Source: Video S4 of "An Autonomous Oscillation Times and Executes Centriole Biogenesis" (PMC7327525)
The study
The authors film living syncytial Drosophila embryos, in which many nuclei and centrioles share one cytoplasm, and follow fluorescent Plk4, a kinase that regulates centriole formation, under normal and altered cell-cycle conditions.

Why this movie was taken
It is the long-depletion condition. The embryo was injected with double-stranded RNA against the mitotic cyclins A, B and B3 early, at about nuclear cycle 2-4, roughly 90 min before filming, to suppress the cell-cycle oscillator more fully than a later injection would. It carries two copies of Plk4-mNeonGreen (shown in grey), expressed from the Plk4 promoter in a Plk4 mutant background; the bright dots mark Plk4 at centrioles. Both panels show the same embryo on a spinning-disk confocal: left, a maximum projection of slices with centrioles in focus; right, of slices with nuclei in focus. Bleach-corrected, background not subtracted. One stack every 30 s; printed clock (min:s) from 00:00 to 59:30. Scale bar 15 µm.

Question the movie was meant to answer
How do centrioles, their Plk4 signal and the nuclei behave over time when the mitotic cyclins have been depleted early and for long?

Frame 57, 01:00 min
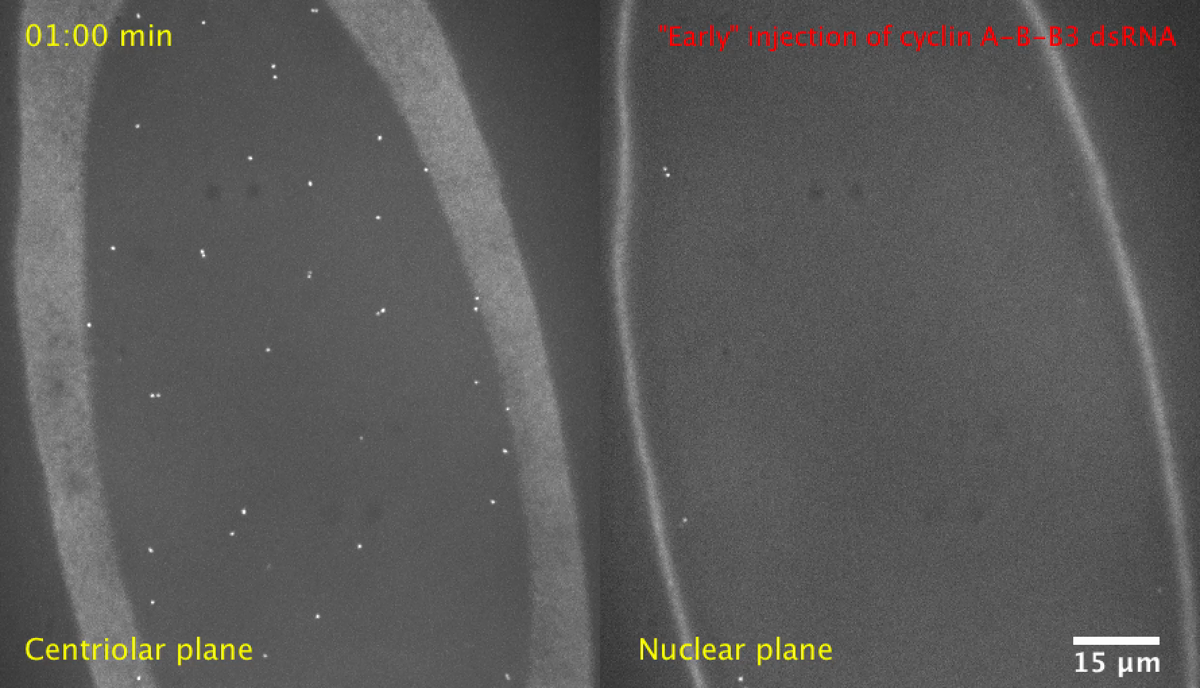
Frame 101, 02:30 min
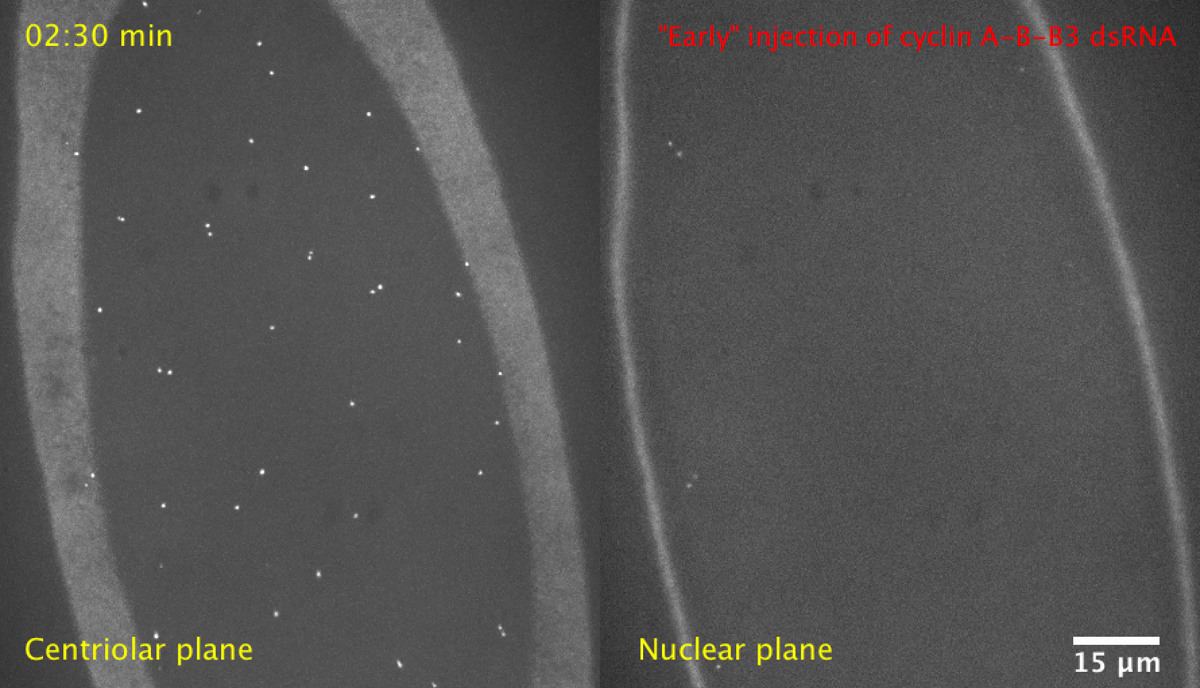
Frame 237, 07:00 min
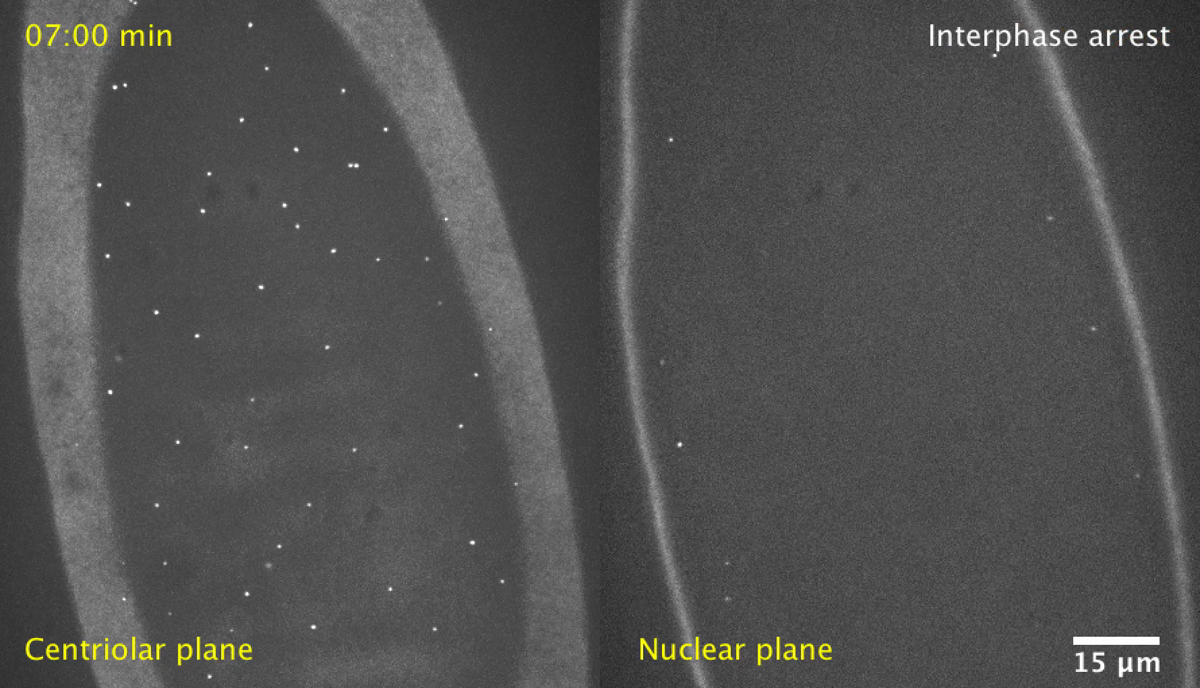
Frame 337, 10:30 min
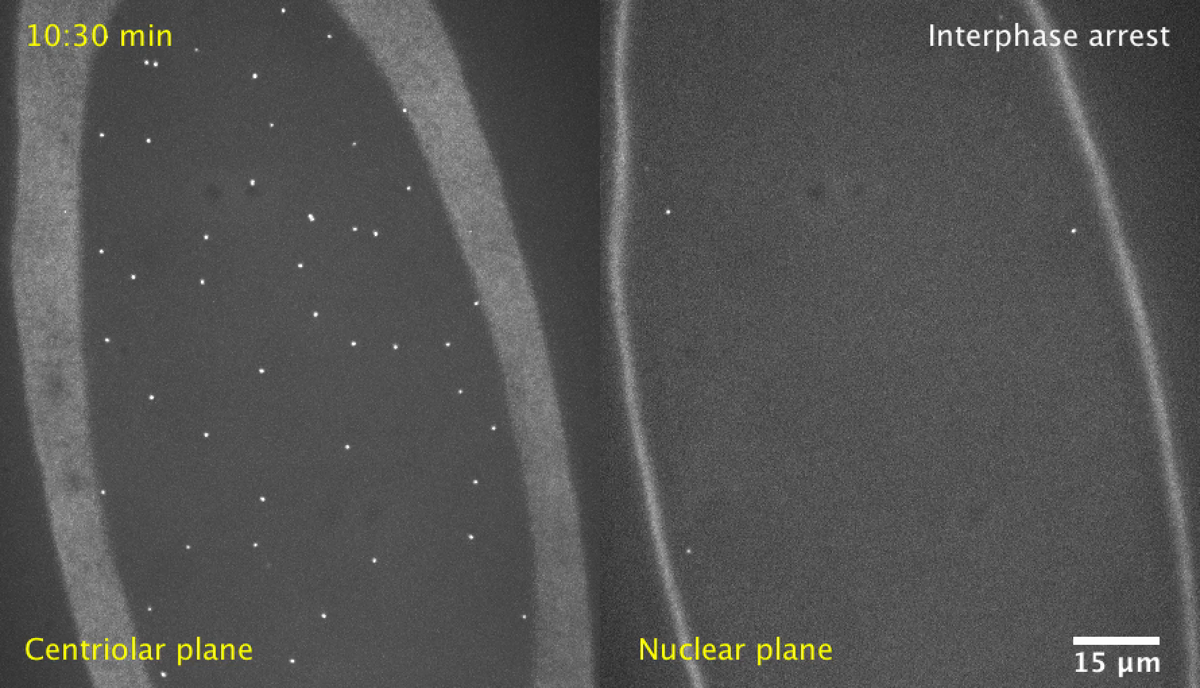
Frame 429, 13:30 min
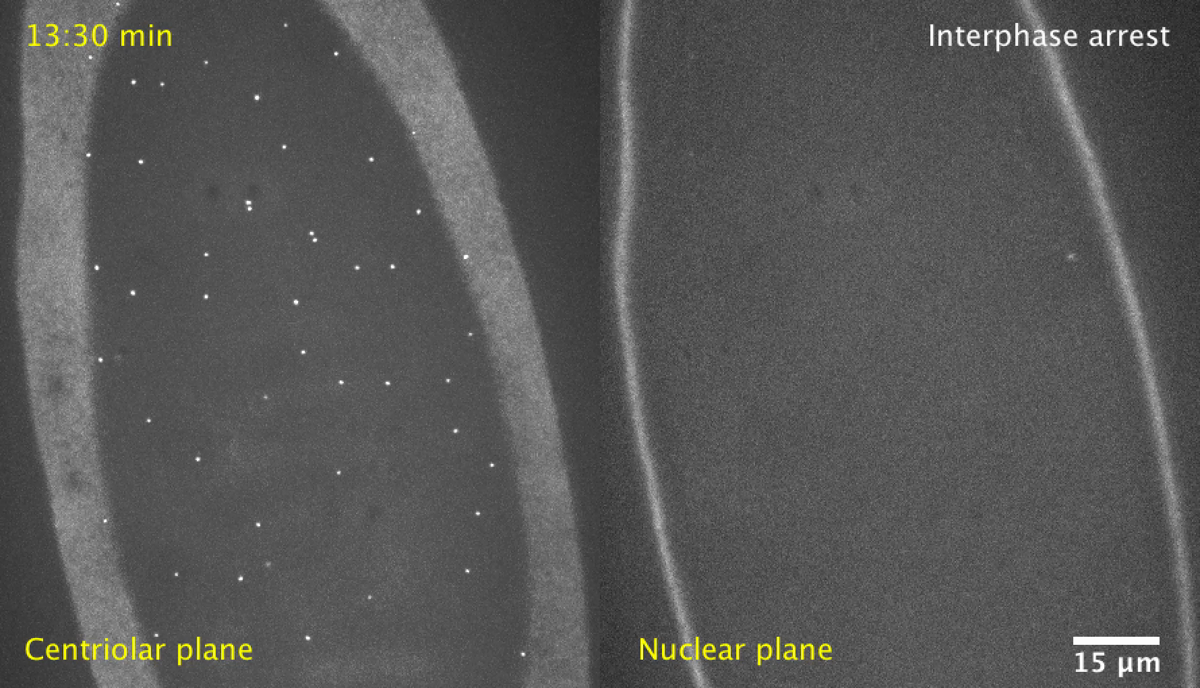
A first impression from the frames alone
Centrioles that have left a partner split again, without nuclear division and out of step. Seen: at least ten Plk4-positive centrioles separate from a partner and later resolve into a new doublet, and no nucleus visibly divides. Examples of first and second splits are 00:30 then 23:30, 03:00 then 26:00, and 01:00 then 35:30. Most intervals are 20-35 min, with one near 44 min. Established: a disengaged centriole normally needs a new daughter before it can split again. Inference: centriole duplication probably continues on a slow, variable centriole-level clock after early mitotic-cyclin depletion. No marker shows the daughters, and residual Cdk activity is not excluded.

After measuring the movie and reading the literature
Centrioles split again while nuclei stay arrested
In one fly embryo depleted of mitotic cyclins, nine centrioles that had parted from a partner split again 20-44 minutes later although the visible nuclei did not divide; the authors already report and plot this.

What could not be tested comes first. There is no daughter marker, no z-stack and no measure of Cdk, so the movie shows centrioles parting, not daughters being built, and it cannot show that Cdk is dispensable.

The observation holds. After flow-corrected tracking, 27 pairs of Plk4 spots separated from under 9 px to over 25 px within ten minutes and none did the reverse, so chance crossing does not explain them. Nine lineages were followed by eye from a first to a second split, with intervals of 20-44 min and a median of 26 min; a tenth is doubtful. Two of the nine, including the 44 min case, rest on a stitched track. In the seven best-followed sister pairs half of the centrioles (7 of 14) split again. Before its second split each of the nine brightened more than non-splitting centrioles did at the same times; afterwards seven of eight dimmed more, and one brightened. Large nuclei, resolved from about 12-20 min, do not divide. Nuclei are not resolved in the first ten minutes, so the first splits may include a last mitotic exit.

The interpretation is partly supported. Continued duplication is the natural inference. A Cdk-free clock in each centriole is not: adding a Cdk1/2 inhibitor to cyclin RNAi is reported to stop the centrosome cycle. 'Out of step' is also only partly right. Splits fall in two loose waves, 14 by 12 min and 13 at 20-32 min, with four later. This departs from a constant rate with 4-min and 8-min bins but not clearly with 6-min bins. Sisters differed in fate no more than chance (p = 0.43), and in two of five pairs the sister that did not split was at least as bright.

In the shorter-depletion movie a second round of separations occurs beside persistent nuclei, 39 separations against no approach, but re-splitting of a single lineage could not be shown there. In the cycling control counts rise at cycle boundaries; the tracker failed its positive control there.

The finding is in the source paper. The text and this movie's legend say that some centrioles duplicate one or more times while nuclei stay arrested, Figure 5B plots single centrioles with two separations about 27 and 34 min apart, and Figure S8 gives fertile and sterile fractions. The authors concede that residual cell-cycle activity cannot be excluded. At most, the loose clustering in time in this one embryo is left over.

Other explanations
1. Crossing or depth overlap of unrelated centrioles: against, 0 approaches vs 27 separations and spots seen to elongate then part. No z-stack, so a single event could still be this. About 0.03 for most events.
2. Pairs made before filming or before the arrest and released late: possible for the first splits and for late events with no earlier split. For the 9 re-splits it needs a third centriole already in place; the 20-44 min delay with a fresh Plk4 rise in 9 of 9 argues against. No daughter marker. About 0.1.
3. Residual Cdk activity (Cdk1, or Cdk2/cyclin E) permits or times the splits: not excluded. For: wave-like timing; a fast early cytoplasmic flow (2-3 um/min) that reverses at ~6 min, though only two waves exist and no link was tested; and Frs stopping the centrosome cycle under cyclin RNAi. Against full coupling: nuclei do not divide and splits spread over minutes. About 0.6 that some Cdk activity is needed; compatible with the main reading.
4. The first wave is the last real mitotic exit: the 'Interphase arrest' label is absent at 04:00 and present at 06:00 in the supplied sheets, and nuclei are unresolved then. About 0.3. The nine re-splits, all at 20 min or later, would still be nucleus-free.
5. Focus or bleaching: cannot make paired separations, but can hide some.

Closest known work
PMC7327525 (source, opened): same movie, same event, same conclusion; it does not tabulate split-to-split intervals.
PMC7608951 (opened), the nearest other paper: centrosome cycles continue after cyclin RNAi, giving about eight centrosomes per nucleus, and adding the Cdk1/2 inhibitor Frs stops both cycles. Same phenomenon; no single-centriole timing or Plk4. It weakens a Cdk-independent reading.
PMC2698964, McCleland and O'Farrell 2008 (could not be opened): cited by both papers for this uncoupling.
PMC4046630 (opened): disengagement and Asl licensing; background for needing a new daughter.
PMC9442473 (opened in part): Cdk phosphorylation of Ana2; background.
PMC10898259: search abstract only.
Left as new: at most the loose temporal clustering and the absence of re-splits before 20 min, in one embryo.

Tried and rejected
Nearest-neighbour linking failed because of bulk flow and burnt-in text. Crossing artefact tested by time reversal: rejected, 0 vs 27. Sister asymmetry: 5 of 7 pairs discordant, p = 0.43, not evidence. Plk4 soon after the first split does not pick the sister that re-splits, and just before the split the non-splitting sister was as bright or brighter in 2 of 5 pairs, so absolute brightness is not decisive. One re-splitter did not dim (1.19-fold up). Flow as a cause: two waves only, not testable. Clustering depends on bin width. Lineage tracking of S3 gave no convincing re-split and that of S1 failed its positive control.

